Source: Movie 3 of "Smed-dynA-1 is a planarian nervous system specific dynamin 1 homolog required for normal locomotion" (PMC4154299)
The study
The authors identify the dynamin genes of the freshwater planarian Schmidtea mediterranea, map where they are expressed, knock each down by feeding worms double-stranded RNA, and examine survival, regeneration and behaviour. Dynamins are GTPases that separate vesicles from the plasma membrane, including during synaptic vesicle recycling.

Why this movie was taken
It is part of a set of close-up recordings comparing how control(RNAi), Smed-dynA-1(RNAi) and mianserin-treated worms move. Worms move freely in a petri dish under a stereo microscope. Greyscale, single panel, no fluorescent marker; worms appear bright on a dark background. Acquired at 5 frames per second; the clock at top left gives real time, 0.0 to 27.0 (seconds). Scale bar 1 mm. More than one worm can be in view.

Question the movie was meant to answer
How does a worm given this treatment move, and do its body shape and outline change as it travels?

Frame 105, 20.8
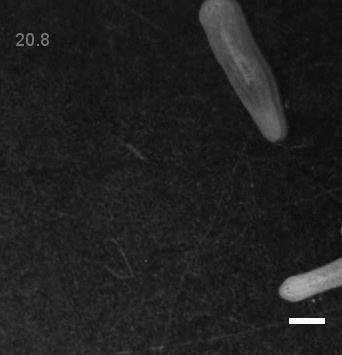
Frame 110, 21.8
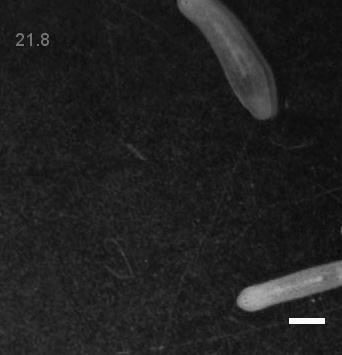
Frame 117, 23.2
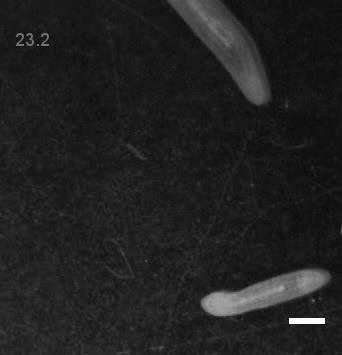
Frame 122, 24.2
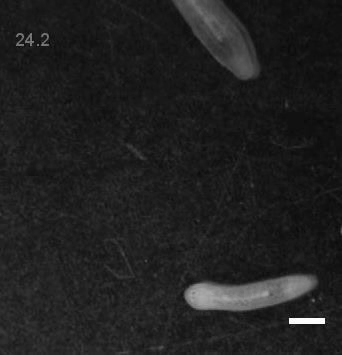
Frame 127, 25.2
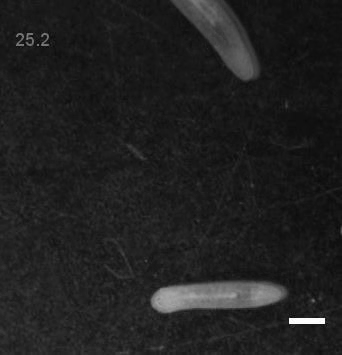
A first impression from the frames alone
The glider brakes and swings its head where the first worm had been anchored 20 s earlier: a possible response to mucus or adhesive residue. Seen: the second worm moves at about 1.1-1.2 mm/s until its head tip crosses the edge of the area the first worm's rear body covered in frames 1-18 (about 21.6-21.8 s). It then slows, veers slightly left, turns right (the way the first worm went), nearly stalls as its head reaches the far side of that area (about 23.0-23.6 s), and recovers. The notes leave this braking unexplained; it starts before the crease, and a later smooth bend costs almost no speed. Established: planarians lay mucus, grip with secretions and carry chemosensory cells in the head. Inference: the head met residue and sampled it, or the residue added drag. Recovery while the trunk still lies over the same area favours a head-sensed cue over simple drag. One event only, and a faint dish scratch lies close by, so this could be coincidence.

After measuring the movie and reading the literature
A gliding flatworm's brief slow-down and head turn
A gliding flatworm halved its speed for about two seconds and turned its head while crossing a spot another worm had left 14-22 seconds earlier, but with one crossing in one movie we cannot tell a reaction to the trail from a spontaneous pause.

The tests that would settle this cannot be run here: there is 1 trail crossing in 4 movies, and only 1 other fast glider to give a pause rate.

What is seen: the second worm glides over ground the first worm left 14-22 s before, slows and turns. Head speed falls from 1.21±0.07 mm/s (frames 105-112) to 0.58±0.10 (frames 115-122) and returns to 1.07±0.08. The tail slows too, to 0.28-0.42 mm/s. The first reader's timing needs correction. The tip enters at 21.6 s, full speed holds through 22.2 s, and slowing begins at 22.4 s, inside the footprint. The head then swings about 15 degrees right in 0.2 s as the body shortens from 4.16 to 3.98 mm. The worm never quite stalls, and no clear left veer comes first.

What this excludes: drag is not the main cause, since full speed returns at maximum body overlap. The visible scratch is an unlikely trigger, since slowing starts about 0.7 mm before it.

What remains open: a head-sensed cue fits well. Occupancy of the footprint by the head follows speed with r=-0.95 at 0.8 s lag, among the best 2 of 41 displaced footprints. But 8 of the 41 displacements, spanning about 1 mm, reach -0.90 or stronger, and a random onset falls in the footprint about one time in five. The match is one event.

Against coincidence also stand the control glider, which does not brake in 34 gliding frames despite turning about 60 degrees, and this worm's own later bend with little slowing. Its speed is well above the knockdown mean of 0.52±0.31 mm/s, so the paper's high stop rate may not describe it. The pauses in the other movies are in a slow worm and in a worm starting from near rest, not comparable brakes.

For an ordinary cause stands the paper itself: knockdown worms often stop, turn and wiggle the head. Spontaneous swings of this size are known in Dugesia. In the text, figures and supplement text read, the paper does not discuss trails or the second worm. Freshwater flatworm mucus is a durable trail, and a review passage allows for communication between planarians, but I found no tested response to a fresh trail.

I put a spontaneous slow-and-turn at about 50%, residue sensing at about 22%. The cause and the second worm's treatment are untested. Many filmed crossings of fresh, aged and washed trails are needed.

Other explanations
1. Head-sensed residue (mucus, adhesive, waterborne cue) from worm 1: about 22%. For: slowing while the head is inside, recovery as the head and not the trunk leaves, r=-0.95 at 0.8 s lag; freshwater flatworm mucus can be stained as a durable trail. Against: no response for about 0.8 s after tip entry; the match tolerates about 1 mm of displacement; dish history before filming unknown; no residue visible (32.1 versus 31.2 grey levels, texture s.d. about 5; weak test).
2. Scratch, particle or unseen feature: about 17%. For: a faint scratch lies ahead at x about 178-188 and short marks at x 230-240; the 1 mm looseness lets nearby features fit too. Against: slowing begins about 0.7 mm or more before that scratch and the worm accelerates across it. An unseen feature cannot be excluded.
3. Shared vibration or flow, or worm 1's movement: about 7%. Static background; worm 1's tail advances in frames 116-120 while worm 2 is slow.
4. Passive drag: about 4%. Against: full speed at maximum overlap.

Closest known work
PMC4154299 (source, opened, passages): nearest; same class of behaviour (stop, turn, head wiggle in dynA-1 RNAi), not tied to another worm's former position.
PMC4635015 (opened, passages): spontaneous head swings ('wigwag') in Dugesia japonica without cues; no braking or trail test.
PMC6155068 (opened, passages): swing s.d. ±18.7 deg, about once per 0.77 s, at about 1 mm/s; similar swing size, other species.
PMC6441204 (opened, passages): Polycelis tenuis lays a mucus layer about 15 µm thick, sensed by nematodes; flatworm response not tested in what I read.
PMC8662385 (opened, passages): auricles in chemotaxis; says communication with conspecifics may contribute to foraging, citing Pearl 1903 and Iwai 2010 (not opened).
PMC3937710, PMC7069403 (openings only): mucus-trail following in a snail and an abalone.
Left as new: only the coincidence of one slow-down with one footprint.

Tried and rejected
Braking at the entry edge: rejected. Passive drag: rejected as main cause. Contact with the visible scratch as trigger: disfavoured. Visible residue: none, weak test. My first claim that pauses repeat in 2 of 2 movies: withdrawn, because those are not brakes from a fast glide. Footprint-shift test: observed place is among the best 2 of 41 shifts, which goes against pure coincidence, but shifts are not independent and lag was free. Pharynx template tracking failed after about frame 119, so geodesic bands and the tail edge were used. Trunk values before frame 109 and tail values before frame 115 are unusable (body cut by the image edge); length at frame 114 is a lower bound.

